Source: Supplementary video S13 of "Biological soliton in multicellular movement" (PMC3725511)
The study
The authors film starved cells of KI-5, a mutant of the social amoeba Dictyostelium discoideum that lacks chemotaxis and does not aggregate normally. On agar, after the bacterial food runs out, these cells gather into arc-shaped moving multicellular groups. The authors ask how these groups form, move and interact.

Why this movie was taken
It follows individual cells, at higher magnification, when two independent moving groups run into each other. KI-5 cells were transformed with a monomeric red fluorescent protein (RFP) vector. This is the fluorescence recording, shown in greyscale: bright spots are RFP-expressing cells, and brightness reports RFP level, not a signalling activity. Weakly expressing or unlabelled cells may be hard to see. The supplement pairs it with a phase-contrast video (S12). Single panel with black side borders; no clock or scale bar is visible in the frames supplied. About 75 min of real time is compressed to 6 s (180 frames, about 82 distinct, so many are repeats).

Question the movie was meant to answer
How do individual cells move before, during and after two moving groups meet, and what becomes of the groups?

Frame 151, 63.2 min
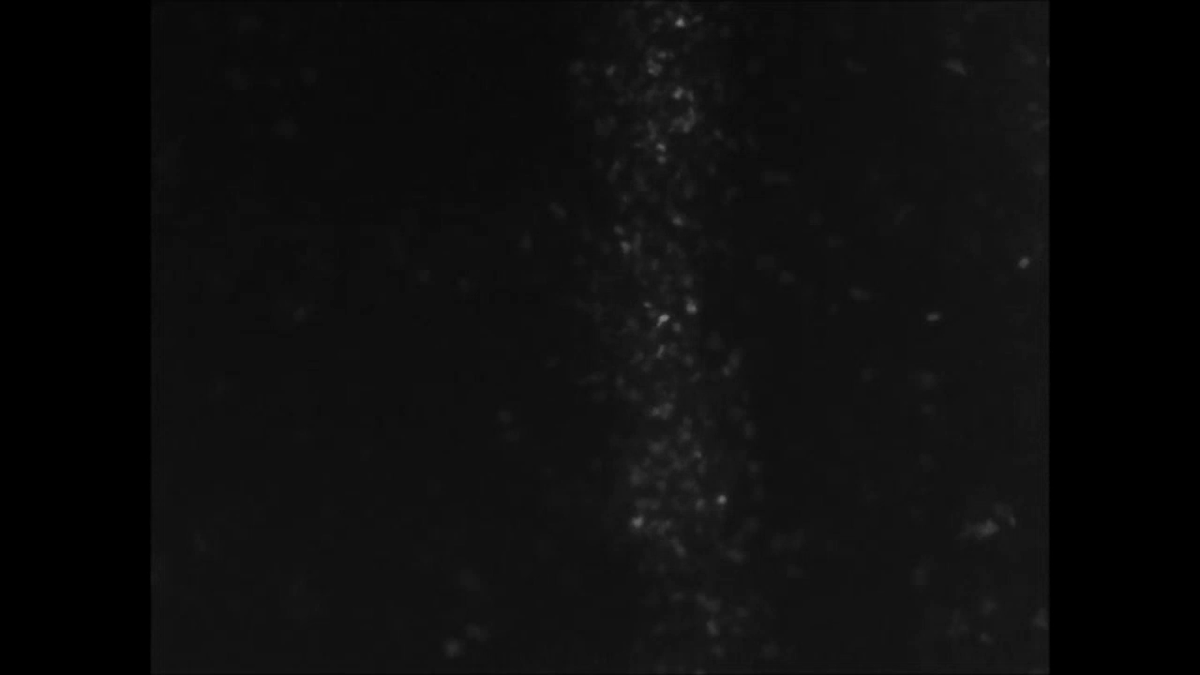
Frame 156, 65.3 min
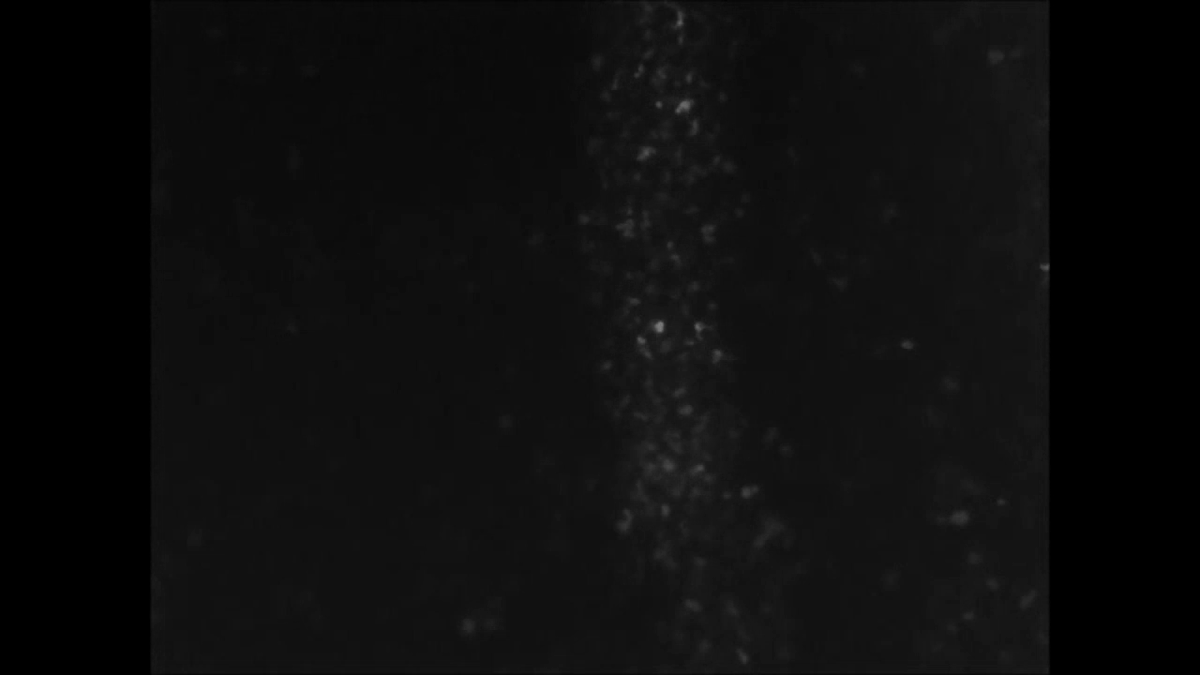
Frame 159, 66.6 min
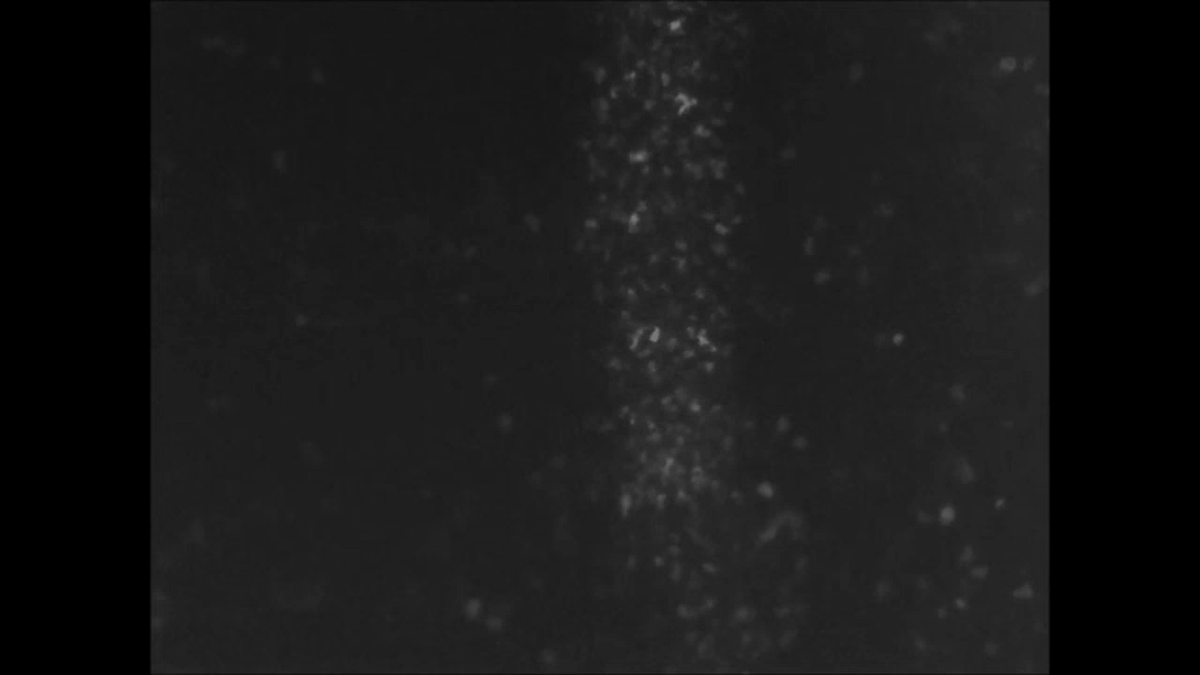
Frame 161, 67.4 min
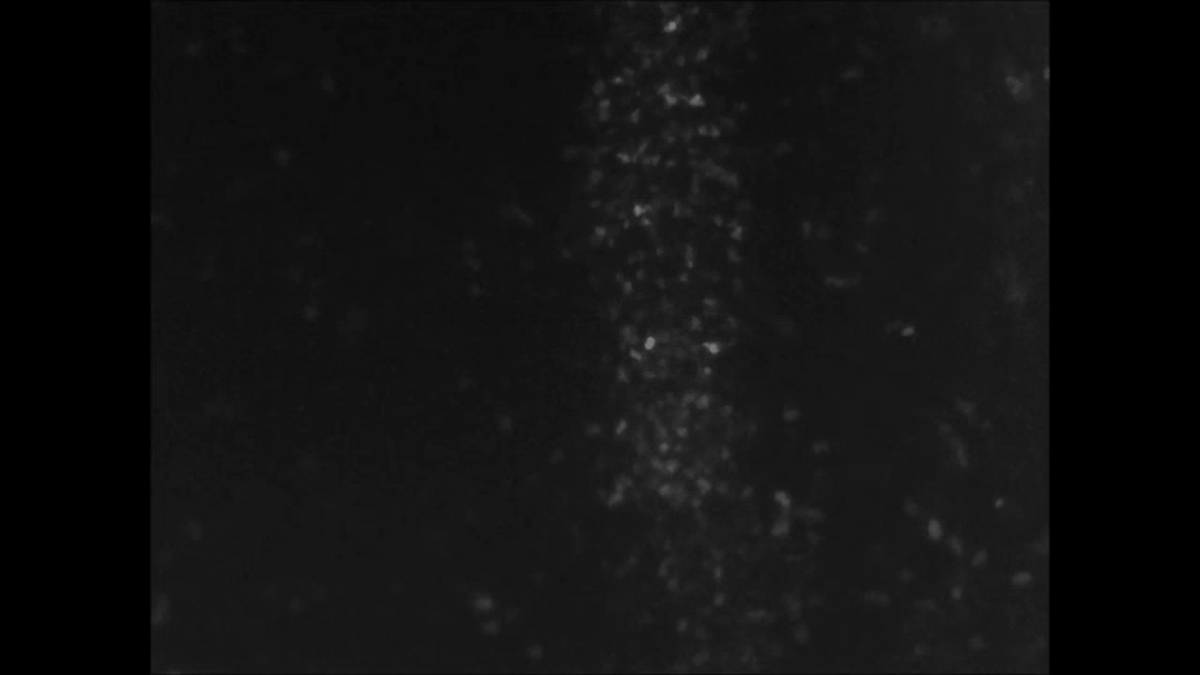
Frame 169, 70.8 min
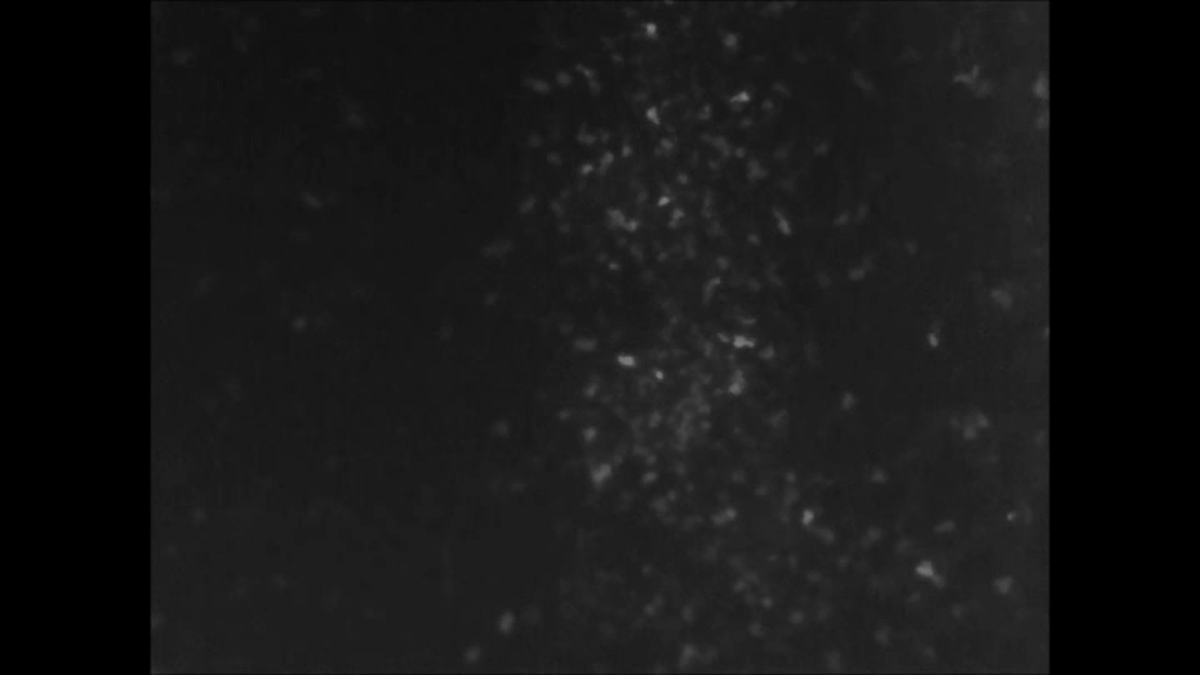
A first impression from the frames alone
Most of the traceable bright cells turn back, although the pattern looks like passage. The notes follow four bright cells from before to after the collision: one passes and three leave on the side they came from. At population level two streams separate at about the old pace, which in density alone would look like two groups crossing. Four cells cannot give a proportion, and brightness may select unusual cells. Even so, density alone cannot tell passage from reflection here, and the identity of the emerging groups is open.

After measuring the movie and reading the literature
Colliding amoeba groups: some cells reverse, some continue
In one filmed collision, two moving groups of amoebae merged, stalled for about six minutes and separated; of eight cells I could follow through, three kept their direction and five turned back, too few to say which is commoner.

The test that would settle this claim, a separate colour for each group, cannot be run on this movie. What can be said is narrower. In one collision some cells of each group turn back and some carry on. The first reader's 'most' is not established, and the paper already reports both fates.

Two bands of starved, chemotaxis-deficient Dictyostelium cells approach, fuse and split. The density pattern is ambiguous: two ridges converge and two leave along similar slopes. It is not free crossing, because two opposing streams at contact give way to a single peak near zero for about six minutes and then to opposing streams again. Phase contrast of the same event shows two bright ridges flanking a dark line before the cells part. A second collision, at low magnification, also merges and splits, but its cells are not resolved.

I traced cells through the merged band and checked each step for similar neighbours. Three of eight kept direction and five reversed, with both fates in both groups. Two more cells from the right group formed one blob from which two spots left on opposite sides; if they are the same cells, four of ten passed. Among the five cleanest traces four reversed, which favours the first reader. Cells that turn at the edge avoid the crowded centre, so clean traces may over-represent reversal (inference).

Automated tracking leans the other way: 52-75% pass across settings, with no dependence on brightness, and 46 to 20 in overlapping clusters. Its weaknesses are plain. It classifies about ten cells per run, forward and backward runs differ, and the simulated collisions on which it separated reflection from passage were easier than the real band. The two methods disagree in direction and neither excludes an even split.

Without a collision, 2 of 144 right-moving tracks later moved left, so reversal is much rarer in an isolated band. Why a given cell turns is untested.

The source paper says that some cells in each group maintained and others reversed direction, and that groups separate 'independent of the original direction'; Figure 4 marks one of each. Figures 1, 3 and 5 and the supplement add no proportion. Later work on these cells says that bands appear to pass through each other. Myxococcus ripples are a known case in which apparent passage hides reflection.

Verdict: a sound caution about density, already answered in kind by the paper, with an overstated 'most'. All that is left as new is a rough count from one collision.

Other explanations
1) Mostly reflection (over 70% reverse), about 0.15. For: 5 of 8 traces, 6 of 10 with the pair, 4 of the 5 cleanest. Against: cells turning at the edge avoid the crowded centre and are easier to follow (inference); the tracker leans to passage. The first reader's 1 of 4 passing is expected often at 50:50 (one or fewer: 5/16).
2) Mostly passage (over 80%), about 0.1. For: tracker 52-75% pass, a check clusters 46 to 20, and full passage reads only 71-80%. Against: clear reversals B, F, E, G and the stall.
3) Reversals are tracking or splice artefacts, under 0.05. Against: B and F have no competing spot at any step; repeats were removed and brightness normalised; control 2 of 144.
4) Bright cells are unusual: no dependence on brightness among detected cells; very dim or unlabelled cells untested.

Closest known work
Nearest: PMC3725511 (source, read in full), the same event with the same two fates; what is left is only a rough count. PMC7213982 (opened, passages): same KI cells; colliding bands 'appear to pass through each other', single bands turn over cells, tail-following; no cell fates across a band collision in the passages read. PMC13710842 (opened, passages): KI cell pairs align or pass by; not bands. PMC3459850 (opened, passages): Myxococcus ripples appear to pass through but reflect, with most tracked reversals at crest collisions; different organism. PMC4032360 (search opening only, not opened): colliding waves of two labelled E. coli strains branch.

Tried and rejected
Strict two-direction linking left 0-4 end-to-end tracks per setting, mostly background cells, so no proportion. A first single-setting tracker gave 5 pass to 1 reverse forward and 6 to 3 backward, leaning to passage, too few to use. Clustering the ensemble gave 46 pass to 20 reverse but clusters overlap and identities swap. Simple superposition was rejected because of the stall. One script failed and was corrected. Two-colour identity test: not possible with these data.

